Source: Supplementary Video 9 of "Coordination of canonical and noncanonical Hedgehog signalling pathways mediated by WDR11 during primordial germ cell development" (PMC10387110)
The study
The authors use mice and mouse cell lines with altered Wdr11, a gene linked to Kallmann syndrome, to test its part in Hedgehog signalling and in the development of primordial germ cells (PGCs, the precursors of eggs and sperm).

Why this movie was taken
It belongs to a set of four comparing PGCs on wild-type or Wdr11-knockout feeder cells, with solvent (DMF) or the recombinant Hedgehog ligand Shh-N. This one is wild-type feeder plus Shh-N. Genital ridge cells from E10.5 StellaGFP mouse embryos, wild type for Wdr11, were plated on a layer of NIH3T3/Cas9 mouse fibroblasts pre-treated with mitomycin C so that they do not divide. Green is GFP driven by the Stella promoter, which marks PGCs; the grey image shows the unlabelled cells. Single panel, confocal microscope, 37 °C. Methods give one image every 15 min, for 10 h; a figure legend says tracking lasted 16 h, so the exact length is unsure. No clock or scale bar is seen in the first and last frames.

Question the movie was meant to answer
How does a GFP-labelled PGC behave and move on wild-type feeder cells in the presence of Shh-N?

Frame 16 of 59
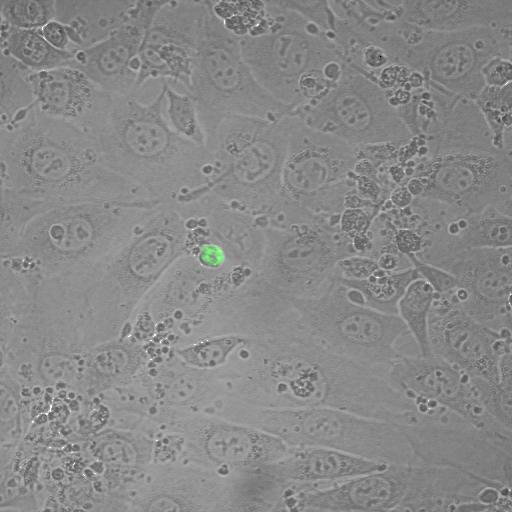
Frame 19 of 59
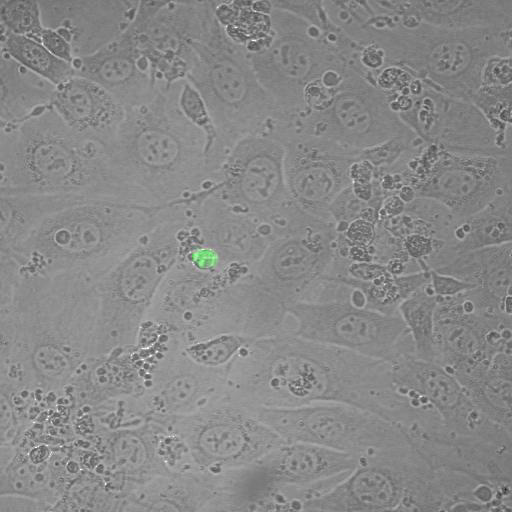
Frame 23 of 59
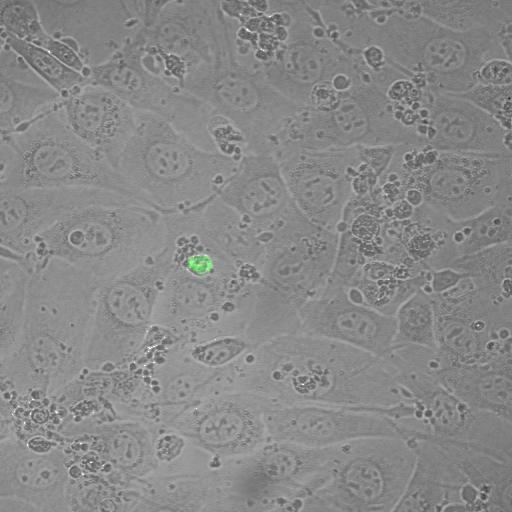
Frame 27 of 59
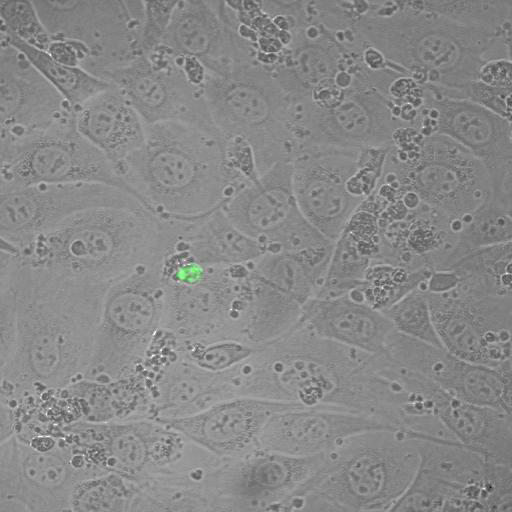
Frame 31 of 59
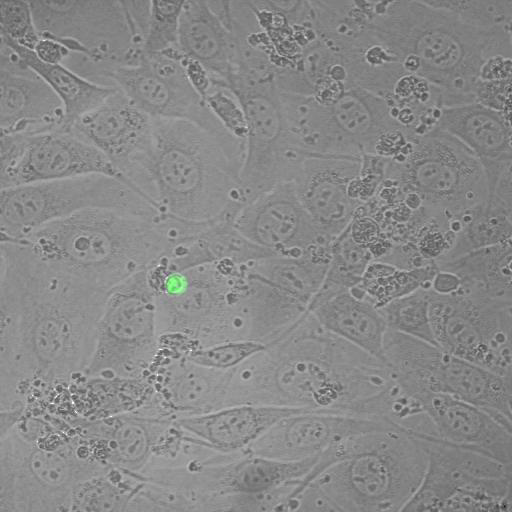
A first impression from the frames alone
PGC and debris arc both travel around the rim of one feeder nucleus. Seen: relative to this faint nucleus, the PGC starts up and to one side (frame 14), comes closer, passes to the other side (about frames 27-36), then swings back over the top (frames 50-59). The companion bodies, and a granular body that touched the PGC in frame 1 and then separated, end on an arc around the same nucleus. A path that looks like drift, park and partial reversal in the dish frame may be movement around a perinuclear zone in the feeder's own frame. Inference: the bulge over the nucleus, surface flow that ends near it, or better adhesion there could confine both living PGC and inert bodies. If so, PGC tracks on feeders partly report feeder surface mechanics, which matters for comparing Shh-N with solvent.

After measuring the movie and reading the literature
Germ cell drifts with one support cell
In this one movie, a mouse germ cell that looks as if it circles a support cell's nucleus only swings to and fro on one side of it, and over the last 35 frames its net shift across the dish matches that of this nucleus, while nuclei show no general gathering of debris.

Two readings failed and come first. The idea of a general zone round nuclei that collects PGCs and debris is not supported: around 36 nuclei, dark bodies are not enriched at 18-35 px (0.80-0.89 of chance), and some 40% of random points lie as close to a nucleus as the PGC does at the end. At frame 14 a different nucleus was nearer. My own alternative, that the narrowing feeder herds everything with its margin, gave a raw correlation of 0.95 for one debris body, but nothing remained once the shared time trend was removed.

The geometry that the reader described is there for one PGC and one nucleus. The PGC swings from 36 degrees right of top to 42 left (frames 14-33) and back to 6 right (frame 59), at 38, then about 22-26, then 32 px. It stays in one upper sector. Companions turn with it at first; a granular body moves from 79 to 21 degrees; another body moves inward and does not follow a ring. In the late frames the PGC goes one way round and the debris the other.

What survives is co-motion. Between frames 25 and 59 the PGC shifts by (-19,+11) px and the nucleus by (-22,+12). After detrending, horizontal motion correlates at 0.72-0.81 with this nucleus and at zero or below with 4 of 4 other nuclei. The vertical correlation, 0.91-0.93, is less telling, because 3 of the 4 others also reach 0.59-0.80. Step correlations are modest (0.23-0.58), and the PGC's 108 px path is much longer than its net shift. I conclude, at about even odds, that the PGC is associated with this one feeder and shifts with it, plus local movement. Attachment, uptake or active following cannot be told apart; depth is missing. The PGC also becomes about 40% smaller in area, with no fall in mean GFP.

It does not generalise yet. In the DMF movie, the only other opened movie with readable nuclei, the PGC leaves its nucleus (0 of 1). Nothing here bears on Shh-N.

The paper's only figure of this assay plots mean accumulated distance in the dish frame; its Methods passages give no feeder correction. T cells steering round underlying nuclei and beads carried by fibroblasts are known. What is left is a modest caution about PGC tracks on moving feeders, from one cell; labelled feeder nuclei in the four-movie set would test it.

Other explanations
1) Narrowing feeder herds bodies with its margin. For: outline narrows about a third; D ends nearer margin and nucleus. Against: no detrended or step correlation. 0.15.
2) Uptake by the feeder. For: PGC area falls about 40% (475 to 292 px), bodies gather inside the outline. Against: mean GFP does not fall (63 to 78, peak saturated), no vacuole or depth seen. 0.15, and it could coexist with the best explanation.
3) Nuclear bulge or better adhesion makes a general track round nuclei. For: steady distance in f23-59; G at fairly steady radius. Against: no enrichment over 36 nuclei, DMF PGC leaves, PGC image overlaps the nuclear edge. 0.07.
4) Chance closeness in a dense layer with independent motion. For: about 40% of points are this close. Against: co-motion in x absent for four other nuclei. 0.1.
5) Stage or focus drift. Against: other nuclei move in other directions. 0.03.

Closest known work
Nearest: PMC4800500 (opened): T cells on endothelial layers mostly avoid crossing underlying nuclei, dependent on A-type lamins. Same: position of a crawling cell judged against the nucleus of the cell below. Differs: leukocytes under flow, avoidance; nothing on being carried in the passages read.
PMC5299216 (opened): beads on Swiss 3T3 lamellipodia are carried toward the nucleus by actin flow. Same: fibroblast moves an attached object. Differs: small beads at the cell edge, short times.
PMC3188585 (opened): mouse PGC velocity and displacement on mitomycin-treated feeders. Same assay; no feeder frame in the passages read.
PMC3485219 (opened by keyword, a check, no match for perinuclear terms). PMC5712531 (abstract): fibroblasts engulf apoptotic cells. PMC5321563 (abstract): lymphocytes crawl within endothelial cells.
Left as new: one PGC whose net shift on a feeder equals that of one feeder nucleus.

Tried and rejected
Margin herding: raw r 0.95 vanished on detrending. Ring enrichment of debris: none. Template tracking of the nucleus before f22: not attempted, too faint. GFP loss as sign of digestion: not seen. Control template tracks of four other nuclei were not checked by eye frame by frame. Not possible here: z-stacks, beads, myosin inhibition. Nuclear or whole-cell rotation not measured.

